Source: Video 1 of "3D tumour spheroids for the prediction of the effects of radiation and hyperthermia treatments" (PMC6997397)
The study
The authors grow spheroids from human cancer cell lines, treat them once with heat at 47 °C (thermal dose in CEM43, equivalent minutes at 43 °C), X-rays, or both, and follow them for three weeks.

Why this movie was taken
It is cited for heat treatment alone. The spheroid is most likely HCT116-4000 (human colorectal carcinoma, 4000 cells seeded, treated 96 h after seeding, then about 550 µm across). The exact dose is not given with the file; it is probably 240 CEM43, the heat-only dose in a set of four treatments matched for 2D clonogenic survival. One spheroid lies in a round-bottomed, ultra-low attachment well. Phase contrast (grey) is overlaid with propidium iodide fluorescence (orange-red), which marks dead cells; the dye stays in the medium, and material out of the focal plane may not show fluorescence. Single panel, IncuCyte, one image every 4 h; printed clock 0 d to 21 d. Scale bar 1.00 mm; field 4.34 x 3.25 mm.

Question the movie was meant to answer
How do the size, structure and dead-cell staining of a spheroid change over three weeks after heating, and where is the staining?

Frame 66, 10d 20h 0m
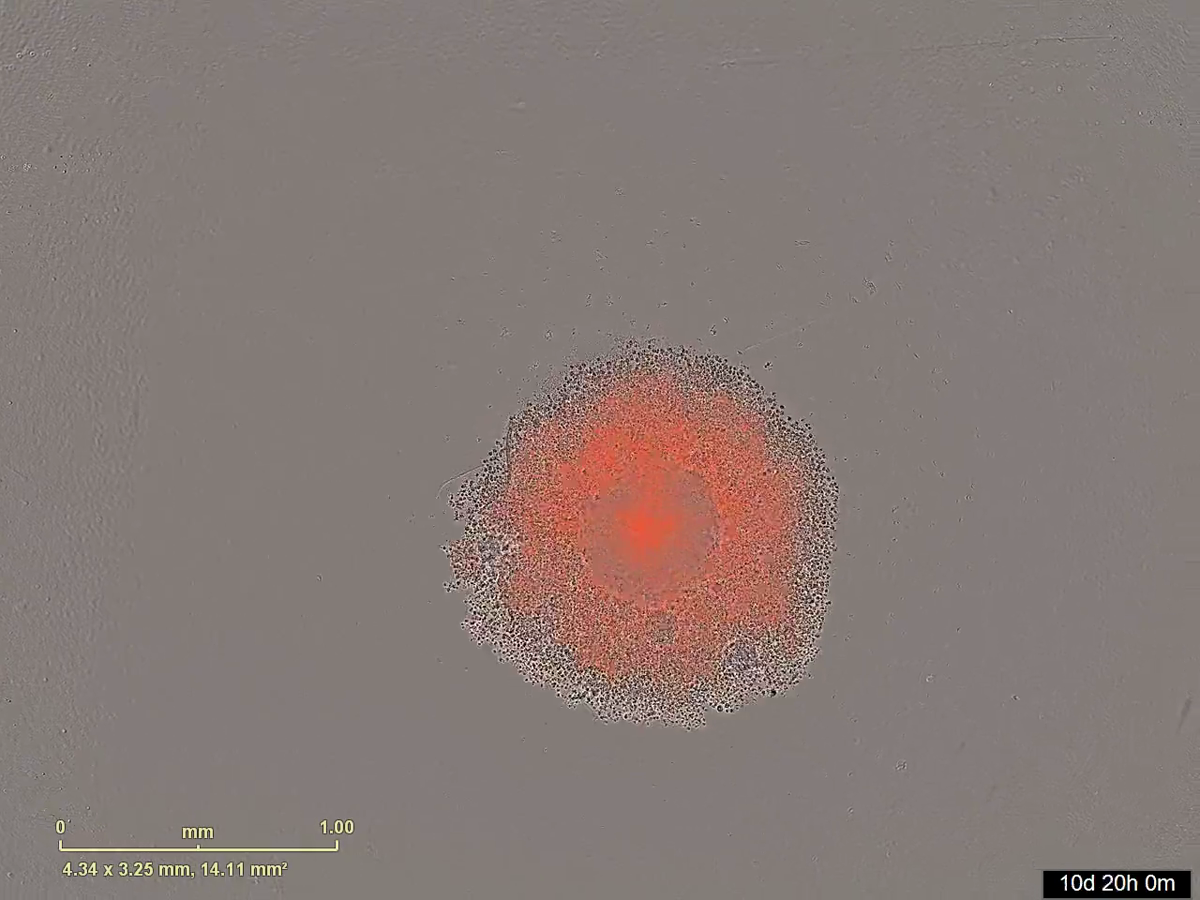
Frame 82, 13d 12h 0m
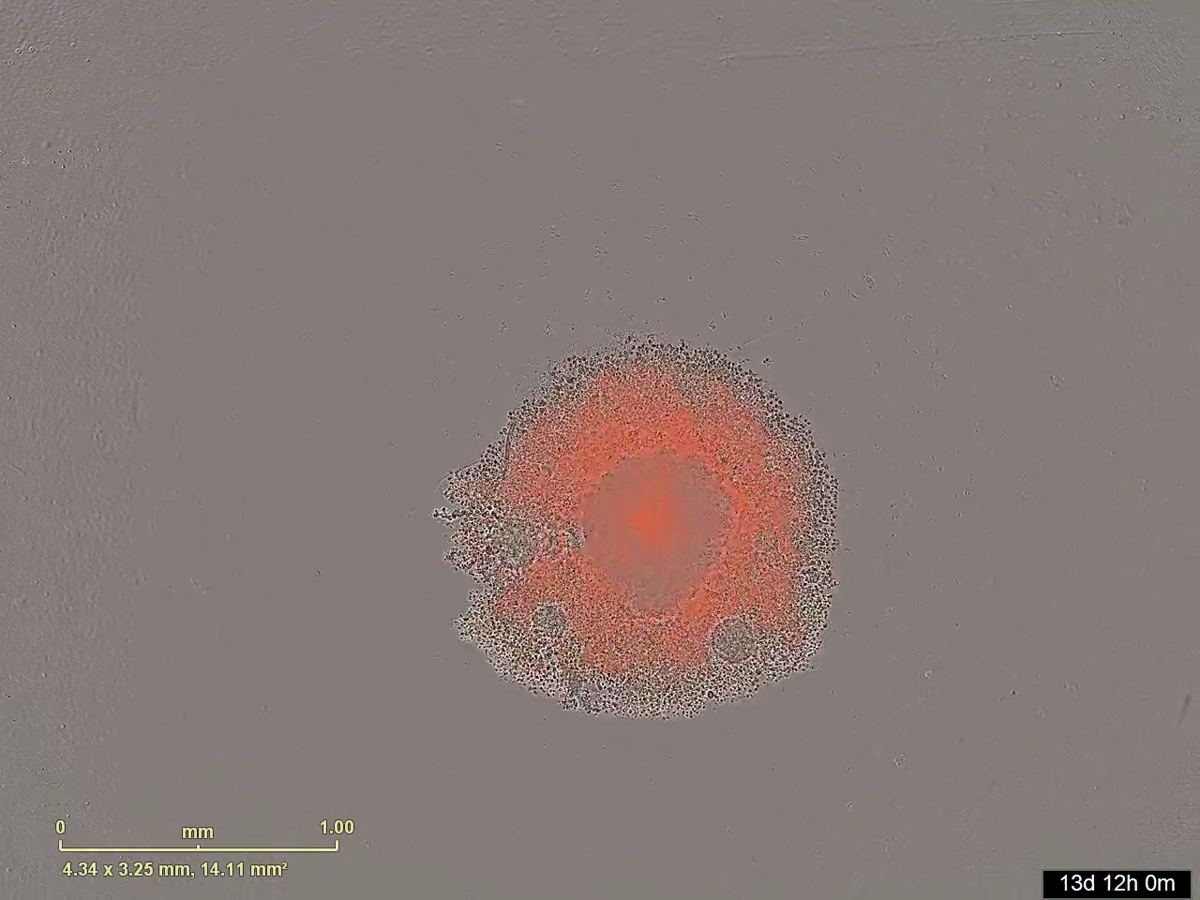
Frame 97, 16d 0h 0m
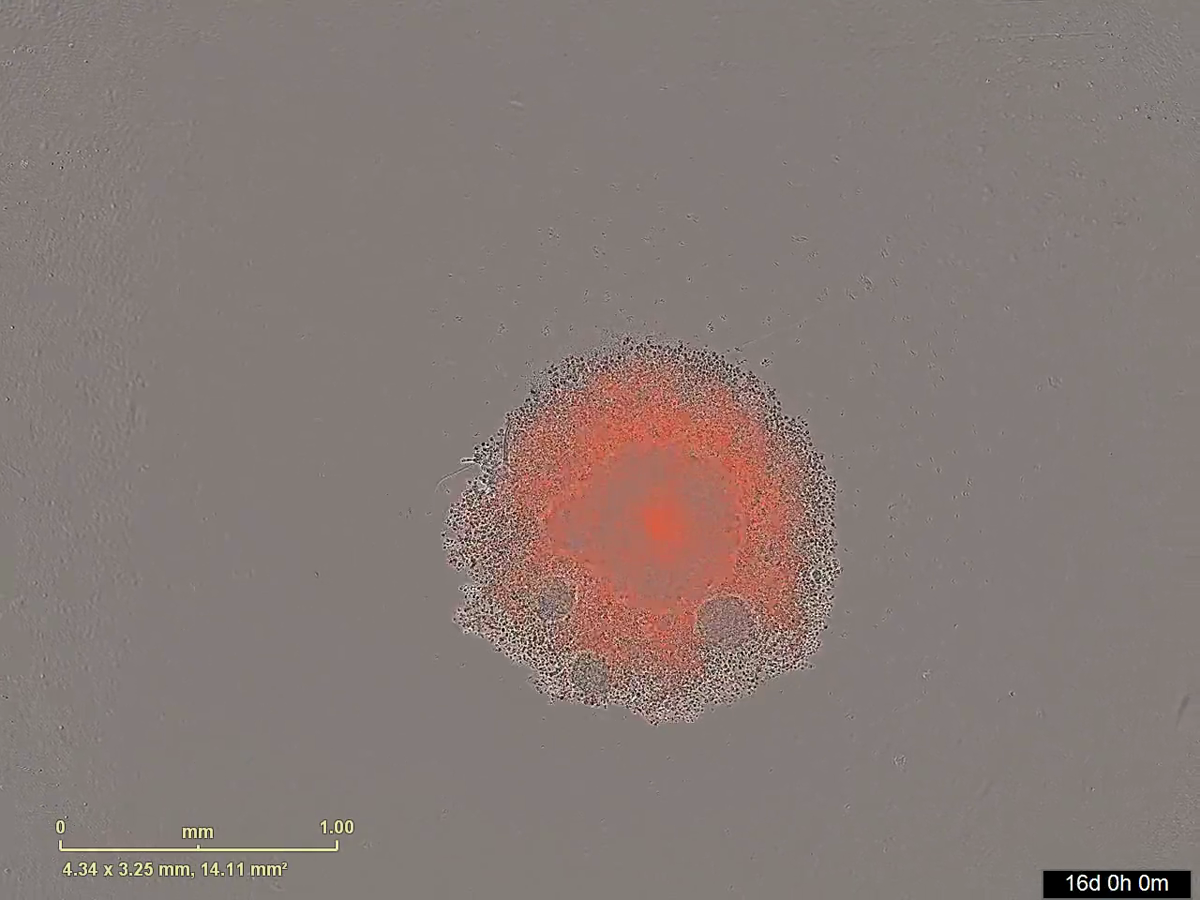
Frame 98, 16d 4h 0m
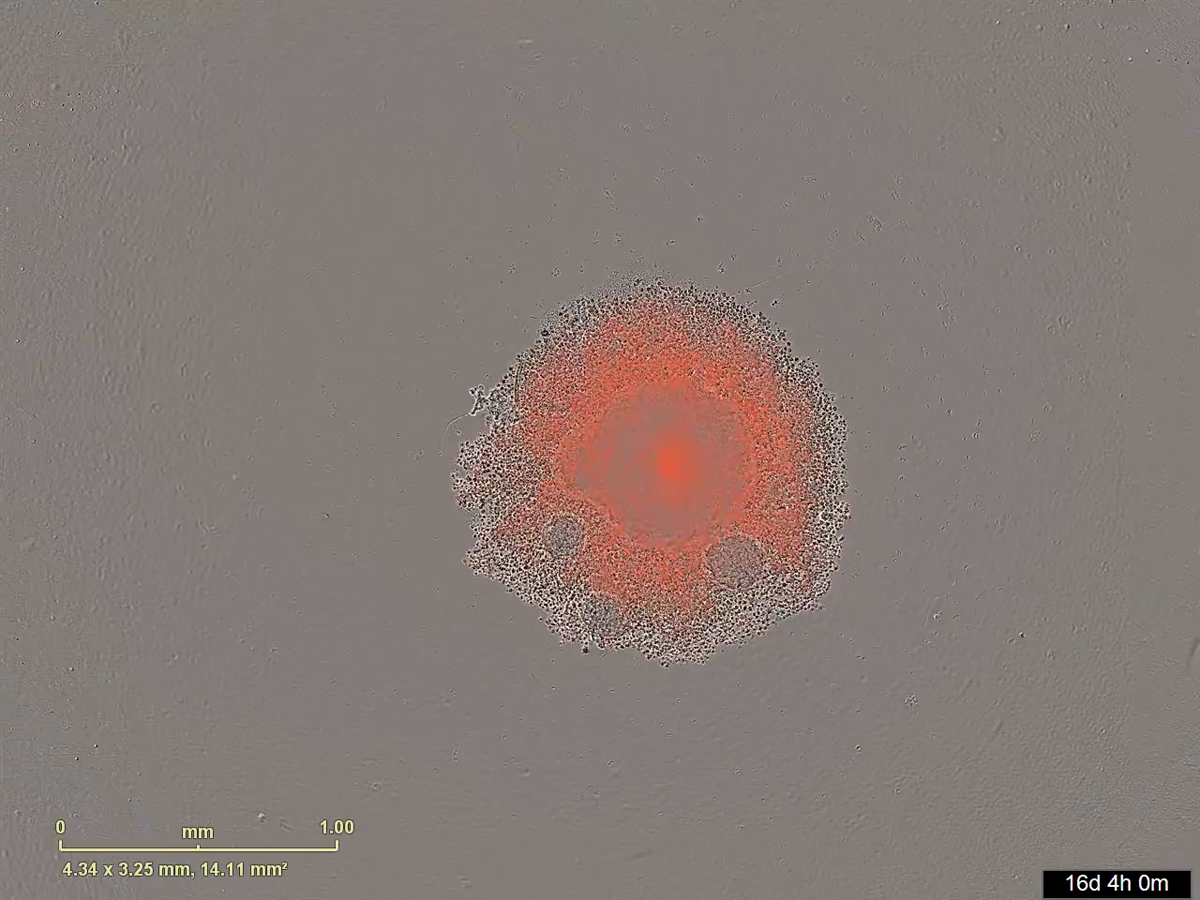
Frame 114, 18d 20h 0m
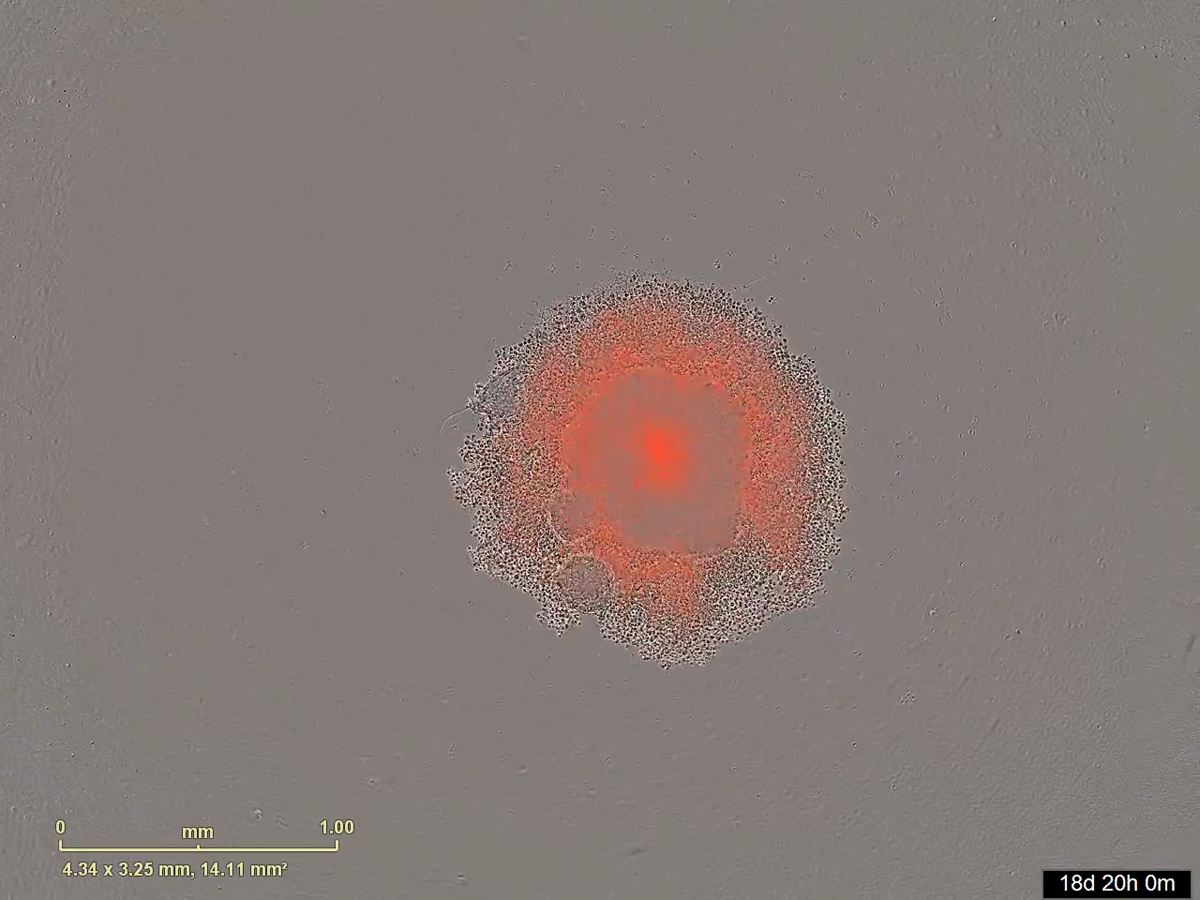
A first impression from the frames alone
A weakly stained bridge joins nodule and disc before the nodule moves in and merges. Seen: around day 13 a small weakly stained patch lies against the disc, and by about 13d 16h a grainy tract spans the gap to the nodule. The nodule then becomes elongated toward the disc, moves along this line and shares its outline by about day 15. Inference: living cells may have formed a contractile or migratory link that pulled the two together. A third small aggregate caught between them, or a groove in the debris, would look similar. The bridge preceding the movement is not what simple downhill sinking predicts.

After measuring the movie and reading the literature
Small clumps fill the gap before fusion
In one heated tumour spheroid, a poorly stained strip with one or two tiny clumps filled the gap between a regrowing side nodule and the central mass for about two days before they fused, but one nodule without such a strip fused at a similar speed, so nothing seen here shows that the strip pulled.

Heat kills much of this spheroid. By the second week a smooth central mass is regrowing inside a skirt of dead, stained cells, and pale nodules appear in the skirt and later join the centre. The question is whether one of them, on the left, was drawn in by a living bridge. No test of force and no live-cell label is available here, so the cause cannot be settled.

The pale strip itself is real, in one nodule of one spheroid. Stain in the gap equals that of the neighbouring debris until frame 71, then falls to 0.64 at frame 78 and 0.57 at frame 84; two other forms of the test agree. It begins near day 12, about a day earlier than the first reader thought. It is not a cable: a coarse pale wedge grows inward from the rim, and in it appear one or two compact granular patches about 55-70 um wide, one resting on the disc. The plate is steady.

The strip comes before the movement, but shows no sign of pulling. The nodule's far edge moves 2 um in the 16 h of frames 84-88, then 83 um in the next 16 h, when nodule, patch and disc meet. Earlier frames are too noisy to use. The one comparison nodule that could be measured, at lower right, had ordinary stained debris in its gap through frame 88 and later advanced 76 um in 16 h. Its gap ratio then fell to 0.79 by frame 97 and 0.70 at frame 103, probably because the nodule grew into the measuring window, and its edge wandered by about 40 um beforehand; both weaken the comparison. Still, a lasting strip is not needed for that speed. Of three gaps measured, only the left one has it.

The simplest account is that small clumps lay in the gap, the nodule grew until it touched them and the disc, and the bodies rounded up together. That the clumps are alive is inference. A bare groove or out-of-focus debris remains possible, as the authors note focal loss in the outer skirt. A brief pull between two images cannot be excluded.

The paper says heated spheroids reform from at least one cluster and cites this video. Its Figure 7 shows what looks like another spheroid with several pale bodies at day 16 and one disc at day 20. It does not describe a strip. Elsewhere, cancer clusters in gel join through outgrowths with a need for myosin, and contact fusion is standard. The other three movies show no such strip, but only one has a fusing nodule, and it tests poorly. This is one event of a known kind, of low interest.

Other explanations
1. Contractile or migratory cellular link (about 8%). For: the strip precedes the advance and lies on its line; the nodule is elongated toward the disc at f87. Against: flat far edge in f84-88; similar speed in 1 of 1 measurable nodules without the strip; beaded form. A pull within one or two 4 h intervals (f87-89) cannot be excluded. Not tested by force.
2. Groove, thinning or out-of-focus debris with no living aggregate (about 20%). For: stain loss spreads inward from the unstained rim between f71 and f78 with coarse rim-like texture (about 25 rising to about 40), and the authors say outer corona leaves the fluorescence focal plane. Against: compact patches with their own outline at f79-86, judged by eye.
3. Gravity or sliding in the round well. For: well shape. Against: the advance is abrupt and coincides with contact. It may contribute; not separately tested.
4. Display or stage artefact (under 2%). Against: ratios are within a frame, registration is stable, and three forms of the stain test agree.

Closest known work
Nearest: PMC10483614 (opened, passages). Cancer clusters in gel coalesce through actin-rich protrusions and multicellular outgrowths that let separated objects touch, move directionally and then round up; myosin II is needed. Same: material in the gap, then movement, then rounding. Different: gel, selected cell lines, labelled actin and inhibitors; here dead debris in a low-attachment well, HCT116 after heat, no label. Left as new: only the setting, in one event, with no evidence that the strip is an outgrowth.
PMC4607978 (opened, passages): PC3 clusters in gel join through long protrusions, about 1 um/h, explained by chemotaxis.
PMC7387529 (opened, passages): spheroid fusion by neck growth, liquid-drop analysis, about 10 um/h surface tension/viscosity ratio. Different quantity, same order as the 5 um/h edge advance here; spheroids start in contact.
PMC7432950 (opened, passages): nanotubes and cytoplasmic bridges between single MCF7 cells; far smaller.
PMC6881451 (abstract opening only): model of spheroid response to radiation and heat.

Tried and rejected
Drift, stage jumps and repeated frames: not the cause. Single-threshold far-edge speeds (87 and 79 um in 16 h) were replaced by medians over 36 settings (83 and 76 um). The left trace before f84 is unusable. The lower-left nodule's edge was not used for speed because neighbours merge across its axis. The first small lower nodule (f62-73) is nearly in contact when first seen, so gives little test. Video 3's nodule gave no clean gap. My earlier wording that the edge was still for two days is withdrawn: it is measured as flat for 16 h only.

